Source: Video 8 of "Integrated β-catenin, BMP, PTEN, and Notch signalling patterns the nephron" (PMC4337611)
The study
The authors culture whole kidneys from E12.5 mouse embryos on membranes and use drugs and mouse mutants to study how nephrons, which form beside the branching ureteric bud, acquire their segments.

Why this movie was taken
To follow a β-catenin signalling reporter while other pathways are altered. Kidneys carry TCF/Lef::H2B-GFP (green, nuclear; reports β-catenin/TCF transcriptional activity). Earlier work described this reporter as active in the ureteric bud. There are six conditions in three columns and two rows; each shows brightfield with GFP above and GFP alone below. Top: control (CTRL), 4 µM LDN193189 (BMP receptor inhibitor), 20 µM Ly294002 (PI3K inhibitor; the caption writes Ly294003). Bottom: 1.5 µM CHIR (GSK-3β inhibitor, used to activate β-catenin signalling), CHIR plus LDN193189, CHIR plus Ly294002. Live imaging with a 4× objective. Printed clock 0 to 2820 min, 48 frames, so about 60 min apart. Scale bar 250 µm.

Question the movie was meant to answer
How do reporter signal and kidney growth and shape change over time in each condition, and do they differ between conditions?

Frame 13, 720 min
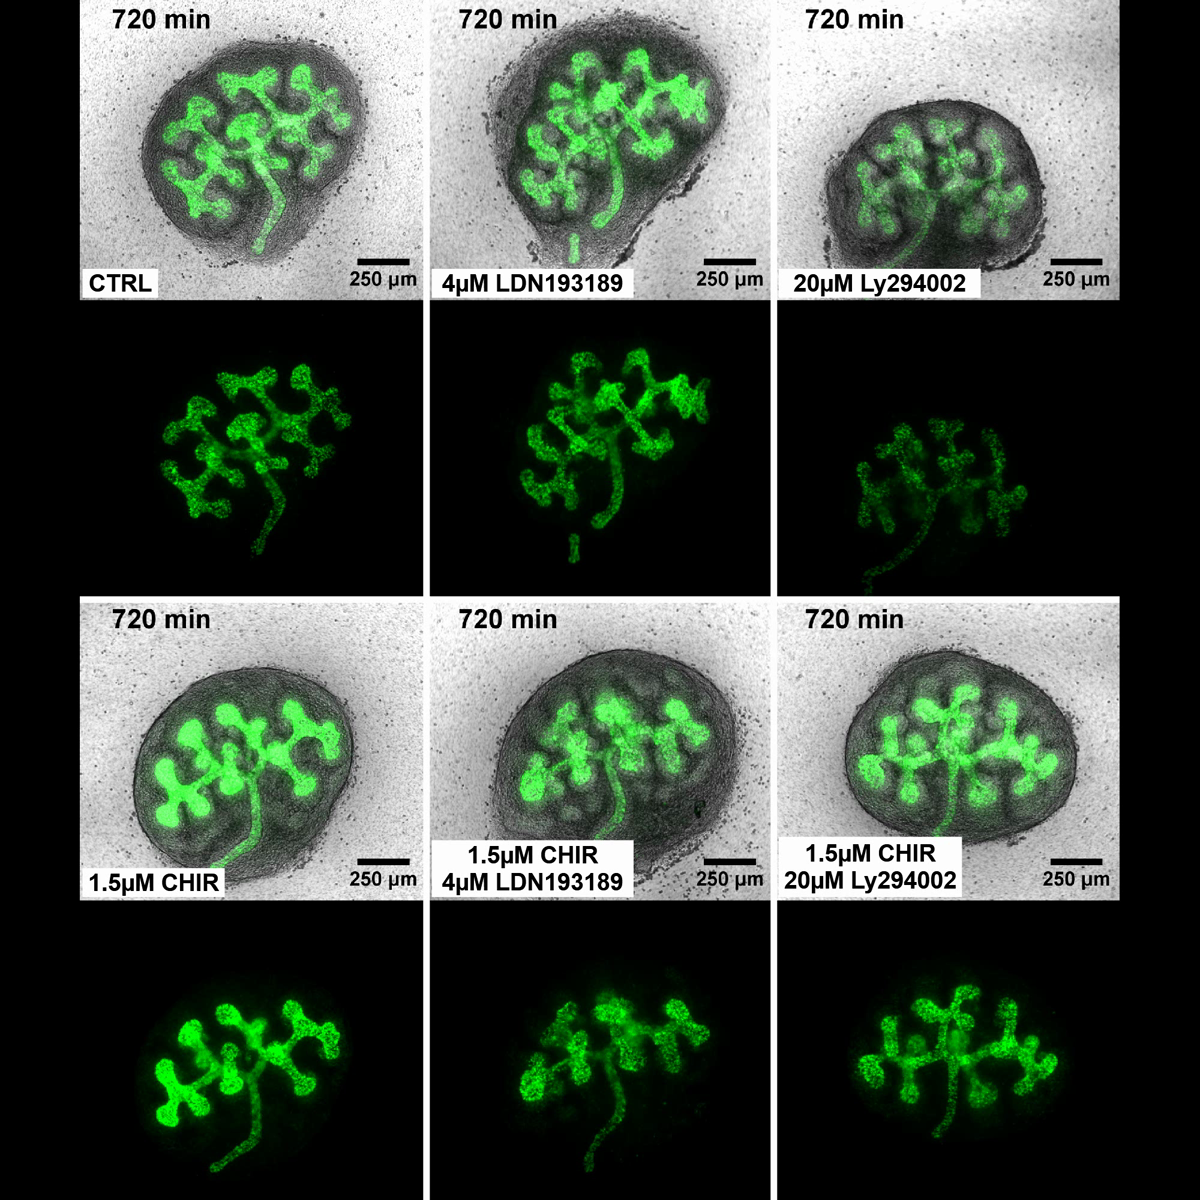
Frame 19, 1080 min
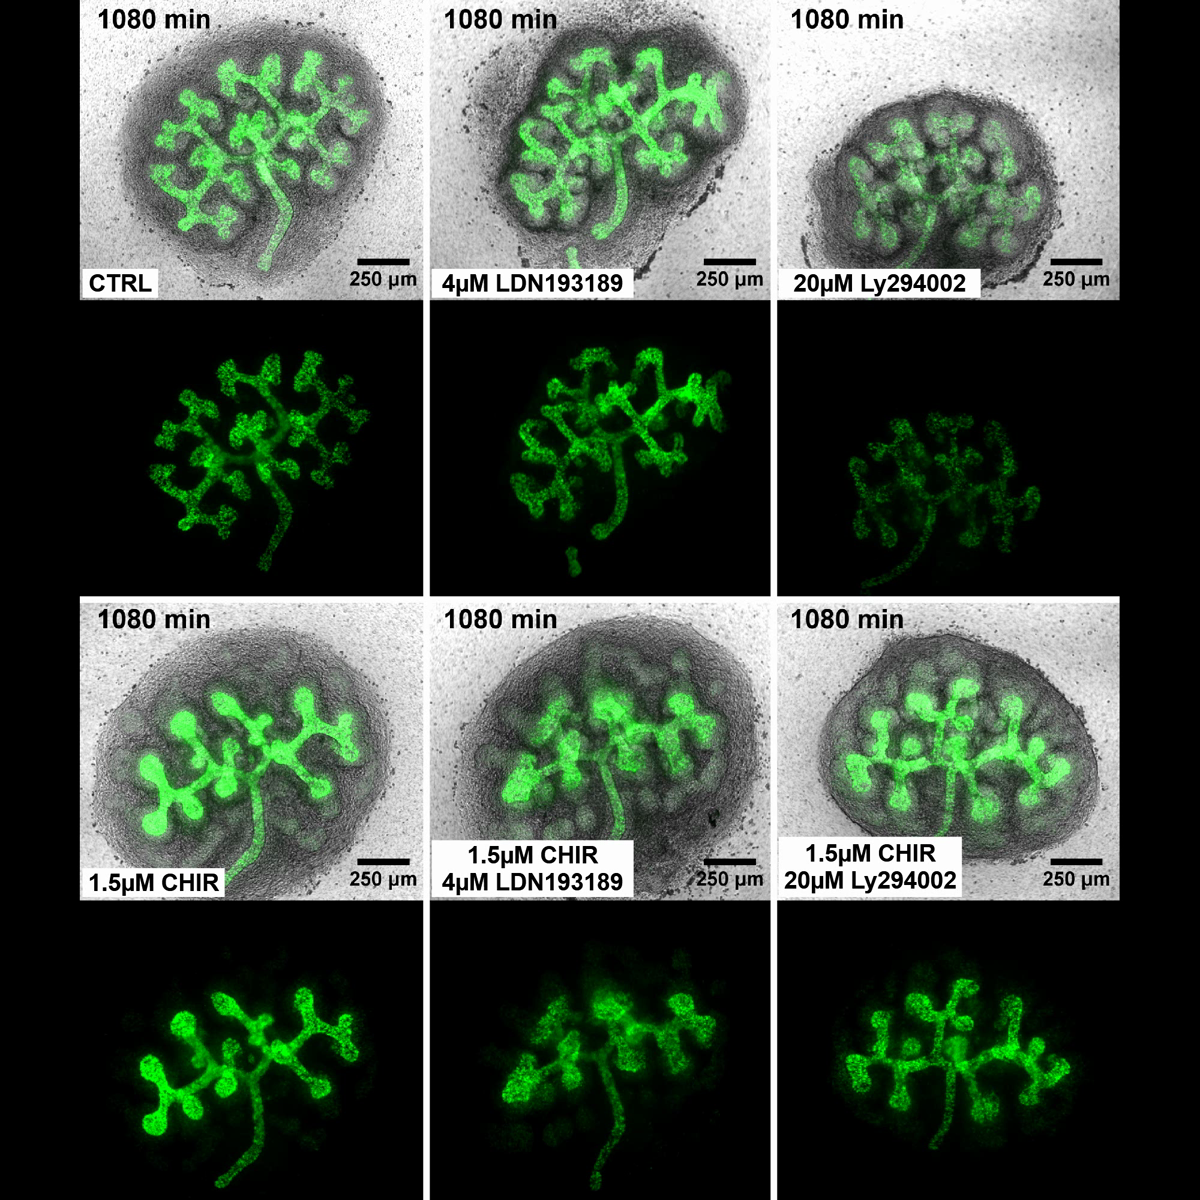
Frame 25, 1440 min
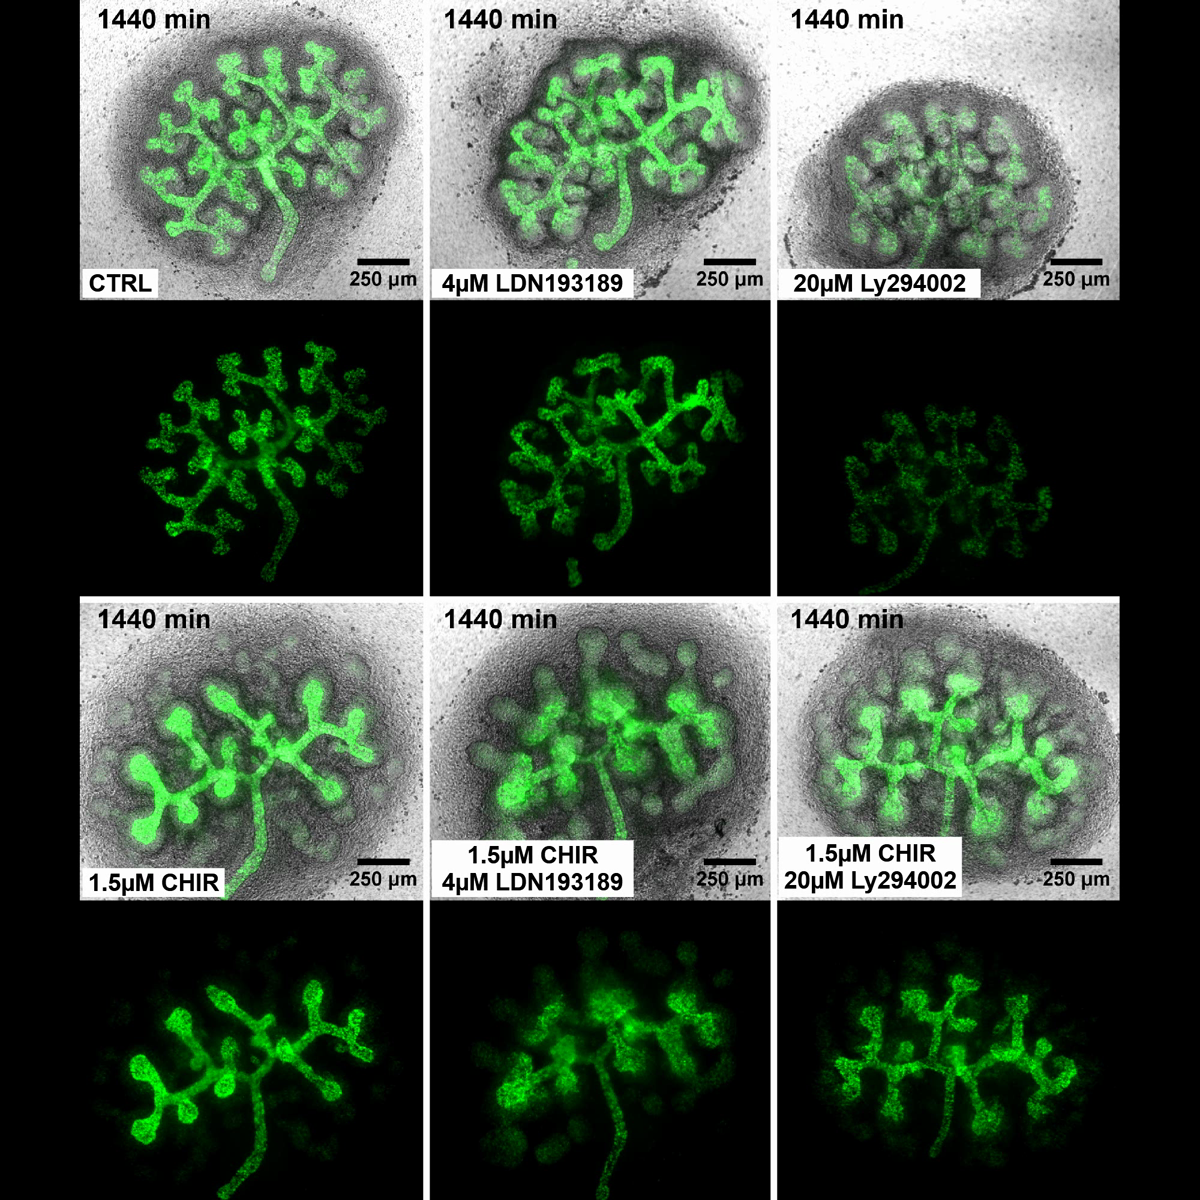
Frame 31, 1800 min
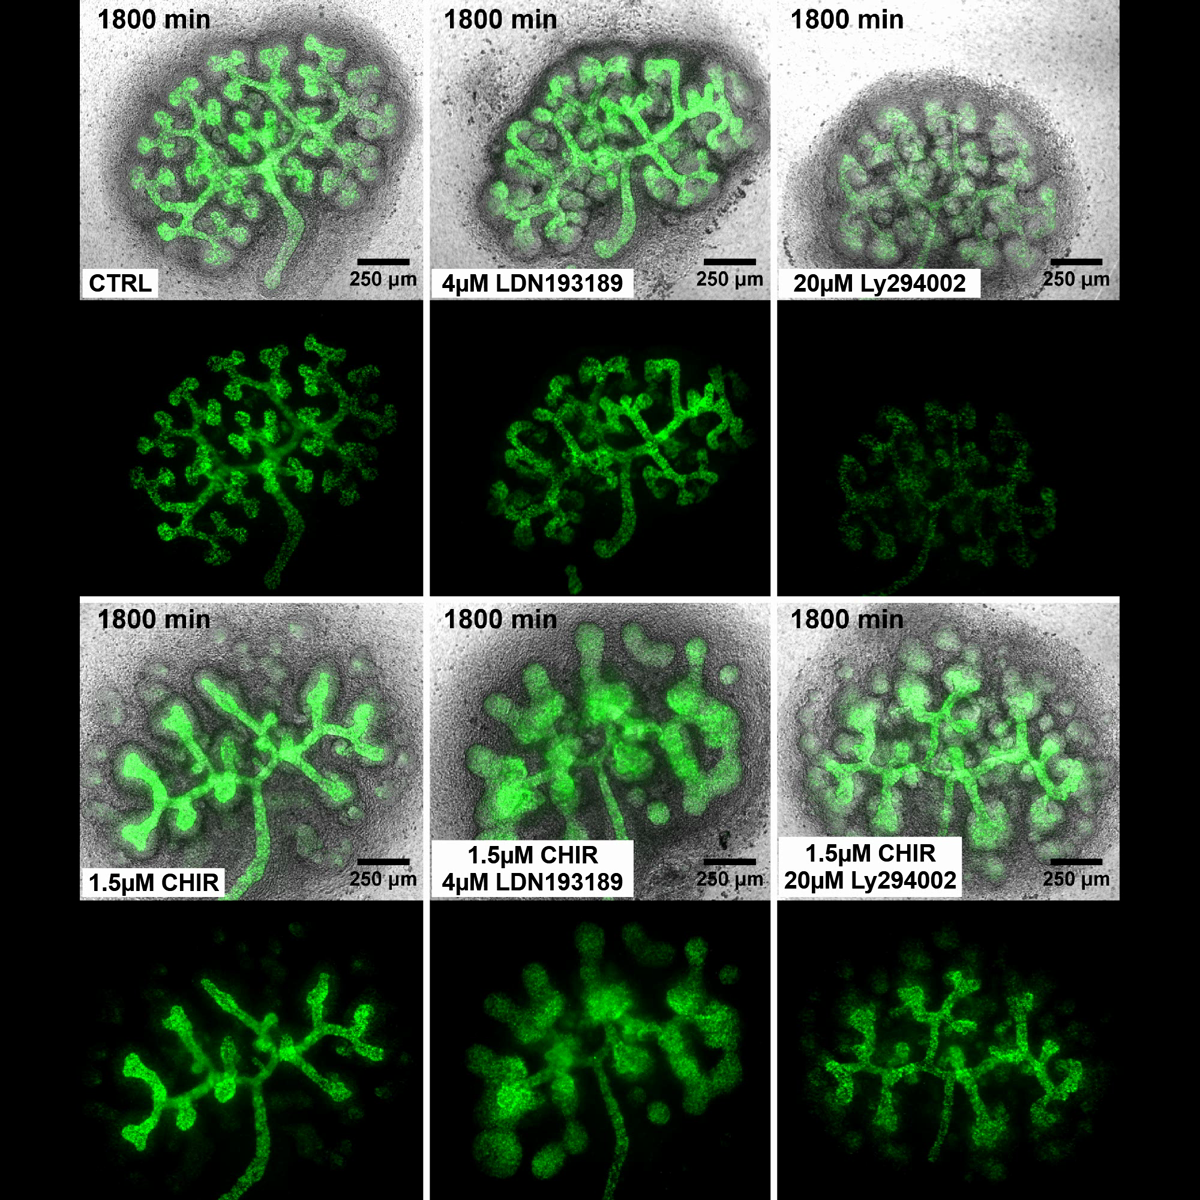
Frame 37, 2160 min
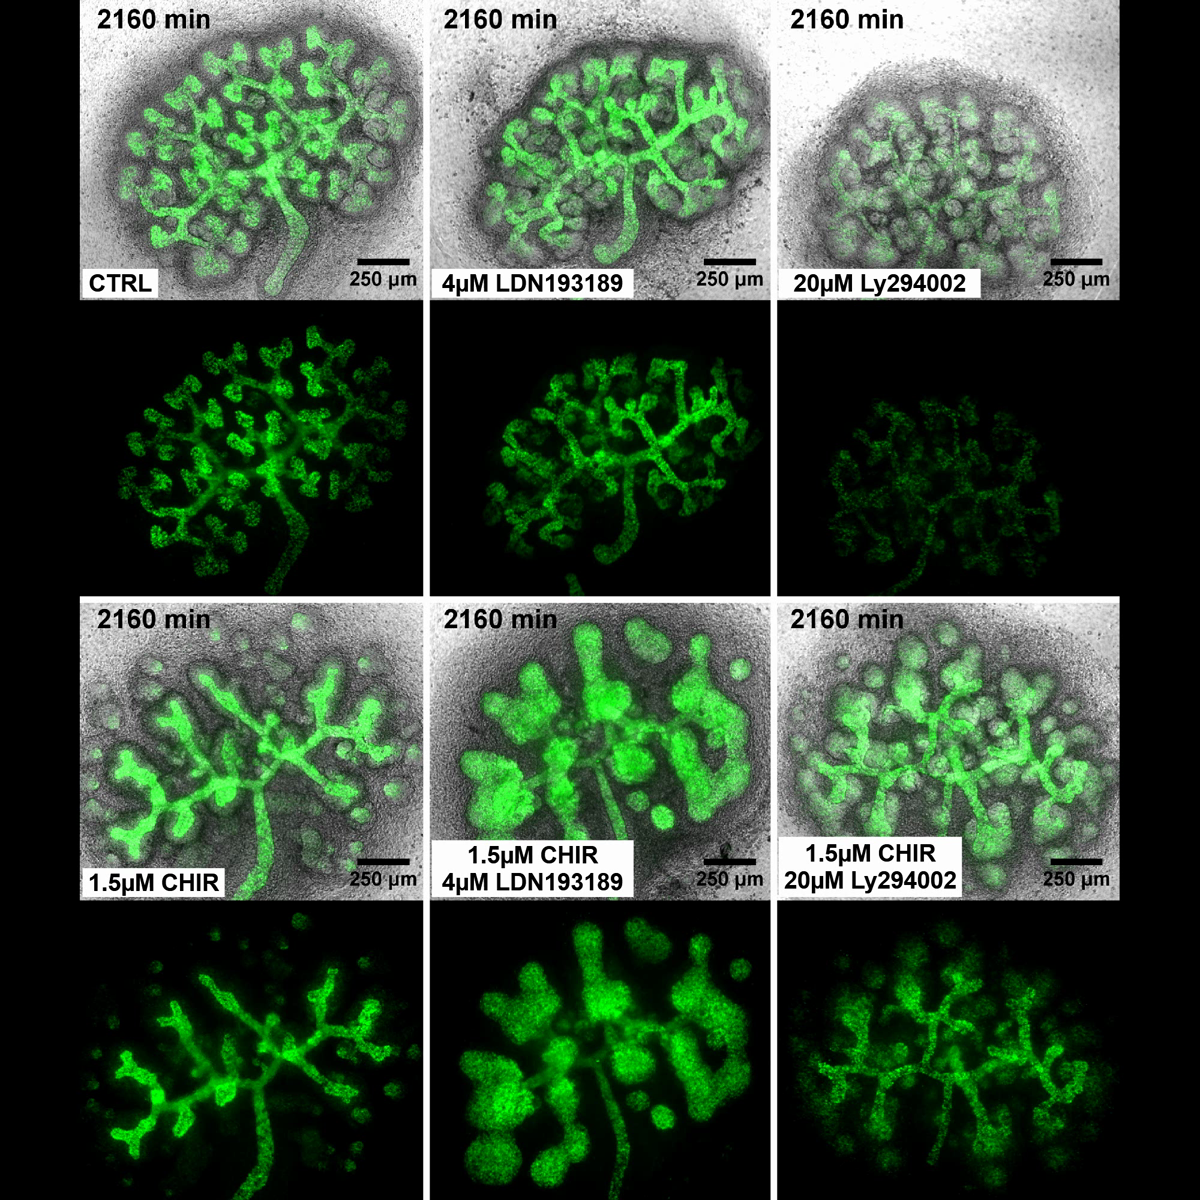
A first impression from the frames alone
Bud tips stall as bulbs, then draw out and fork again under continued CHIR treatment. Seen: between about 720 and 1440 min the tips stay bulbous on thinning stalks with few forks. After about 1800 min several narrow into fingers and fork, while mesenchymal bodies in the same kidney gain reporter. Bud reporter peaks near 720 min and declines by 1440 min. Established: tip branching depends on GDNF/Ret, and CHIR can push progenitors out of the cap. Inference: the bud may adapt through negative feedback, or a surviving or re-formed cap may restore GDNF. Recovery roughly coincides with brightening of the bodies, so they may also supply a bud-directed cue. Plain loss of drug fits poorly.

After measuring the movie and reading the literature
Kidney bud tips pause, then fork under CHIR
In one cultured mouse kidney given a drug that switches on β-catenin signalling, the growing duct tips stayed as bulbs for about a day, then all five tips followed grew slimmer and three of them clearly forked; why they restarted was not tested.

The cause of the restart is untested: no replicate CHIR-only kidney with visible tips, no drug refreshment and no Gdnf or Ret data exist in these files. What is seen is a change of shape in one kidney.

That change is real. The CHIR-only tree holds 12-15 endpoints from 240 to 1440 min while the control goes from 14 to 30. The other two CHIR-containing kidneys show early plateaus too. Of five outer tips followed, all five narrow, from a median of 113 µm at 1020-1260 min to 77 µm at 2820. Three fork clearly at about 1560-1920 min, one makes a small T and one becomes an unforked finger. Only three swell first. Narrowing alone is not special to CHIR, since LDN alone also narrows; the delay followed by forking is the notable part.

Displayed tip reporter peaks at 600-780 min in all five and falls by about a fifth, while the ureter brightens. This does not establish adaptation: the peak is clipped, thinner tips look dimmer, and the authors' same-settings tip measurement is almost flat at 0, 24 and 48 h and above control.

A restored Six2 cap is unlikely. In one other 1.5 µM CHIR kidney, caps break up by 580-880 min and only a remnant remains by 1780-2400. GDNF from Six2-negative mesenchyme is not tested. A cue from the bright bodies is poorly timed, since narrowing begins at 1260-1380 min and the bodies rise mainly after 1800, though reporter lag weakens that. Drug loss is not excluded, as I found no medium change for these cultures, but the bodies gain reporter to the end and CHIR removal gives a different, recovered outcome.

No other movie repeats it fully (0 of 5 opened). Video 4 with CHIR+IWR1 is a partial match and ends early; CHIR+LY in the same movie looks similar by eye. Video 9 seems to show the same kidney, and Videos 3, 5 and 6 cannot show it.

The source paper reports the endpoint, about 12 tips against 47, and pictures sparse forked trees, but not this time course. Abstract searches found none either, which is limited coverage. The safest reading: CHIR delays tips at the ampulla stage in this kidney, and sparse branching later resumes by an unknown route. The next test is Six2 and bud reporters in the same kidneys, with and without fresh CHIR at 24 h.

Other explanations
1. Negative feedback lowers bud β-catenin activity (about 20%). For: displayed tip GFP falls in 5 of 5 tips while the ureter rises. Against: the authors' same-settings tip measurement (four kidneys per treatment) is nearly flat at 0, 24, 48 h in CHIR and above control. The 12 h peak was not sampled; H2B-GFP is stable; thinner tips look dimmer in widefield.
2. Surviving or re-formed Six2 cap restores GDNF (about 10%). Against: no re-forming caps in 1 of 1 Six2-GFP CHIR kidney; one small crescent does survive, and Six2-negative GDNF sources are not excluded.
3. Brightening bodies send a cue (about 5%). Against: narrowing begins at 1260-1380 min, bodies rise mainly after 1800. GFP lag weakens this, since bodies are visible in brightfield from about 1080-1260.
4. Drug loss (about 10-15%, not excluded). No medium change was found for whole-kidney time-lapse. Against: bodies gain reporter to the end, calibrated tip reporter stays high at 48 h, and CHIR removal at 48 h restores glomeruli whereas continued CHIR does not.
5. Flattening or focus artefact of shape (under 5%): flattening should widen bulbs, not divide them.
6. Forks are attached nephrons (low for A-C, whose limbs are continuous with and as bright as the bud; not excluded on the right of the tree).

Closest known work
Nearest: PMC4337611 (opened, source). Same drug, dose and kidneys; reports fewer tips, elevated tip reporter and Six2 loss. Left as new: only the time course, a plateau to about 1440 min and then narrowing and forking, in one kidney. PMC11416353 (opened, passages): CHIR on E12.5 kidneys with RNA-seq; no branching time course in the passages seen. PMC12699178 (opened, passages): ERK-deficient branching-incompetent tips and the ampulla to T-bud sequence; genetic, with no later release in the passages seen. Abstracts only: PMC6484223 and PMC4760680 (GDNF/Ret and branching), PMC6115188 (branching is not affected by nephron formation), PMC4299504 (node retraction).

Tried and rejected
Automated endpoint counts after about 1800 min were not trusted (attached nephrons, overlap); tracked bulbs were used instead. LY-alone segmentation failed (caught a panel border); CHIR+LY body values jump at 1980-2160 min; neither was used. Display-adjusted GFP was not read as absolute activity, as the Methods state contrast was changed for presentation. Video 3 Six2-GFP gain varies, so only the pattern was used. Measurements against the reading: flat calibrated tip reporter, unforked tip D and small-T tip E, no swelling in D and E, narrowing in LDN alone.

